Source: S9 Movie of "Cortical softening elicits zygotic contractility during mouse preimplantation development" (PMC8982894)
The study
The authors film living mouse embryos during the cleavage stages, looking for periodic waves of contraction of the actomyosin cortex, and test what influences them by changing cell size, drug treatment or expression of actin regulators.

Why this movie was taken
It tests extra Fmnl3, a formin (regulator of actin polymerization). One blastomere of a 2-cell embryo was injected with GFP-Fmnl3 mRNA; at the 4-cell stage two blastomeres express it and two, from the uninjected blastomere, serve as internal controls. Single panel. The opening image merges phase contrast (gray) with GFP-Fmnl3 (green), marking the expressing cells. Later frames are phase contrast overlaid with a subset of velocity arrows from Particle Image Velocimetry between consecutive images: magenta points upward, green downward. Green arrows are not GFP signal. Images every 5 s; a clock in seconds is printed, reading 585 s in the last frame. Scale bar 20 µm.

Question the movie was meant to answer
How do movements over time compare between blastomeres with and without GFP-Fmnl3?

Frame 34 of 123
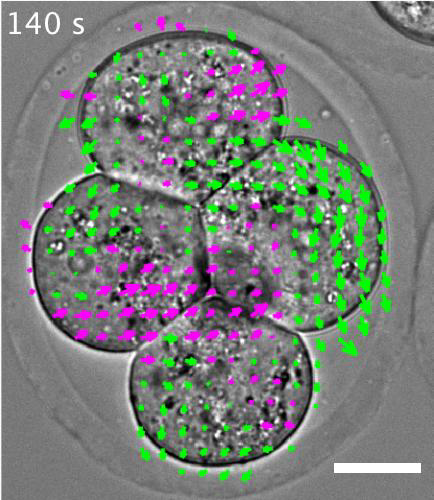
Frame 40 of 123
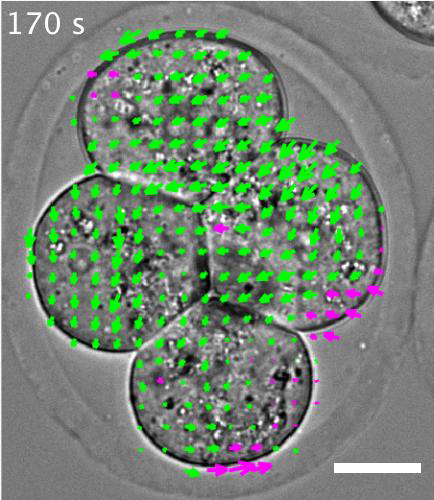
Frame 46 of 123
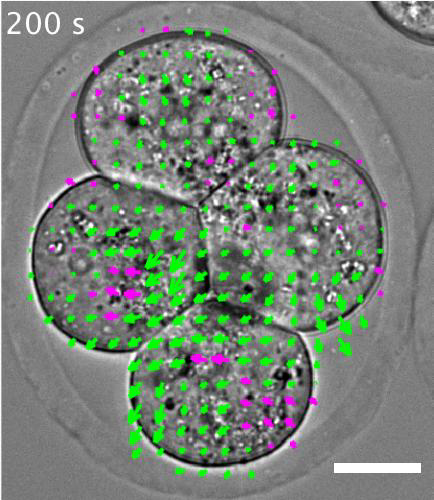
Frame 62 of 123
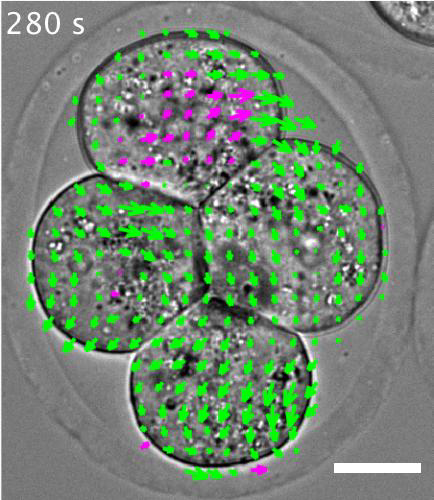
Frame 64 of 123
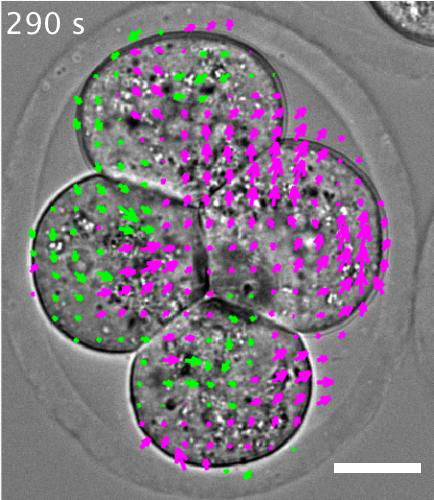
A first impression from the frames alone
Cytoplasm of this Fmnl3 cell streams back and forth while its free surface hardly moves. Seen: granules stream toward the second-control contact at 140, 290-305 and 390 s, and away from it at 200, 370-375 and 550 s. Motion at the free edge is small in several of these episodes. At 140 s and near 200 s, opposite flows lie side by side within the cell. At 140, 305 and 390 s the flow continues across the contact. Established: cell contents are nearly incompressible, so in-plane flow without matching edge motion needs recirculation or flow out of the focal plane. Cytoplasmic actin built by formins can move organelles in mouse oocytes. Inference: either the neighbour moves the contact while a resistant free cortex stays put, or extra cytoplasmic Fmnl3 builds an actin network that moves the contents independently of the surface. The second possibility is not covered by a simple description of damped cortical waves, and the opening image shows mainly cytoplasmic GFP-Fmnl3.

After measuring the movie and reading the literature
Cell contents mostly move with their outline
In one mouse embryo cell given extra Fmnl3, the contents rock back and forth by about a tenth of a micrometre, and their average movement is largely what the moving cell outline predicts, as it also is in the other three cells of that embryo; smaller swirls inside the cell remain unexplained.

The first reader saw granules in one GFP-Fmnl3 blastomere stream toward and away from a control neighbour while the free surface hardly moved, and asked whether formin-built cytoplasmic actin moves the contents.

One needed test is missing. My outline test covers mean interior motion only, about 0.41 of this cell's interior velocity power. Swirls with no mean were compared between cells but not predicted. Isolated Fmnl3 cells, 3D images and an actin reporter are not available here.

The rocking is real but minute: direction confirmed in 5 of 6 episode groups, 390 s being weak, with an rms of 0.08 um, a third of a pixel. Arrows enlarge it greatly, are each shown twice, and come from 10 um windows that blur across contacts.

The quiet surface is partly real. The arc opposite the contact moves about 0.04 um, and at 290 and 390 s the whole free edge is slow. Overall it moves 0.070 um. The interior-to-edge ratio, 1.14, is below both uninjected cells of the embryo (1.25, 1.49) but slightly above two GFP cells in S10 (1.07, 1.02). Quiet arcs occur in 4 of 4 cells, next to the zona; confinement is an inference.

For an incompressible 2D body the outline's normal motion fixes the mean interior motion. This prediction held in 4 of 4 cells of the embryo (r 0.78-0.95), and in this cell with r 0.84 and 0.95, above its time-shift nulls of 0.38 and 0.32. An injected independent oscillation of 0.1 um tripled the residual. Six further cells in S10 and S4 agree (r 0.74-0.96).

Against this reading: about 29% of x variance is unexplained, the interior leads slightly in x, and prediction parts from measurement near 230-260 s. High r survived partly wrong contours in S1. Two of three Fmnl3 cells had less uniform motion and frequent opposed flow, though the reported cell's non-uniform displacement was the lowest of its embryo.

So large independent streaming in this cell is unlikely; small swirls are open. The neighbour reading is partly right: the A-R contact supplies 37% of predicted x but 6% of y motion, the free surface 44% and 56%.

The authors gave the general explanation to referees, without measuring it here in what I read; S6 Fig shows only example traces. Starfish oocytes are the quantitative precedent.

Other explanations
1. Formin-built cytoplasmic actin moves contents independently: about 8%. For: GFP-Fmnl3 mainly cytoplasmic; uniform share of motion is low in two of three Fmnl3 cells (B 0.31, S10 bottom 0.24; A 0.41; unexposed or GFP cells 0.40-0.50) and opposed-flow frames are frequent in the same two (41%, 47%); the unexplained part of A's motion. Against: A's non-uniform displacement, 0.048 um, is below both uninjected cells (0.067, 0.058); isolated cells without extra Fmnl3 have higher interior/edge ratio (1.7-2.0) and non-uniform motion (0.108-0.12 um) in 3 of 3, though that movie has coarser pixels and a different stage; S6B shows no obvious cytoplasmic phalloidin network, but cyan could mask one. Not excluded for local swirls.
2. Neighbour moves the contact while the free cortex stays still: about 10% as worded. For: A-R contact supplies 0.37 of predicted x motion and correlates 0.74 with the interior at zero lag; near half of R leads the contact by 5-10 s. Against: A-R share of y is only 0.06; the free edge supplies 0.44 (x) and 0.56 (y) and moves as much as the contact; cell R correlates weakly with A's interior near zero lag (0.35), rising to 0.5 at +20 s.
3. PIV or noise artefact for the motion itself: about 5%; independent registration recovers it and zona noise is about 0.1 px, 0.02 um. Other causes, including out-of-plane flow: about 2%.
4. Tangential motion on a smooth edge is hard to see: contributes to the impression, untested.

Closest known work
PMC6264906 (opened), nearest: in starfish oocytes interior flow is predicted from measured surface movement and agrees with PIV. Same: outline motion predicts interior motion. Differs: single oocyte, strong wave, full Stokes solution of the flow field; here touching mouse blastomeres, sub-pixel motion, mean flow only.
PMC8982894 (source, opened): authors state in referee responses that surface movement displaces the contents without streaming.
PMC11095938 (abstract only): FMNL2 and organelle distribution in mouse oocytes.
PMC4966953 (abstract only): cortical forces inferred from streaming in C. elegans and mouse oocytes.
Left as new: only a measured outline-interior match in one Fmnl3 blastomere and three neighbours.

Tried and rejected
First registrations were biased by arrow masks and colour halos, seen as unequal within-pair and across-pair changes in cells but not in the arrow-free neighbour embryo; replaced in a check. Arrow parsing kept only for scale. S10 Fmnl3 left cell: contour failed, excluded; its values were r 0.65 and 0.84, slopes 0.61 and 1.11. S1 contours partly wrong, so its r of 0.88-0.97 is not used as support and shows that r alone is forgiving. S10 contact contours cross blurred overlaps and are approximate. The time-shift null and injection control were run only for cell A. Vorticity, divergence and opposed-flow counts use fixed thresholds and are descriptive.

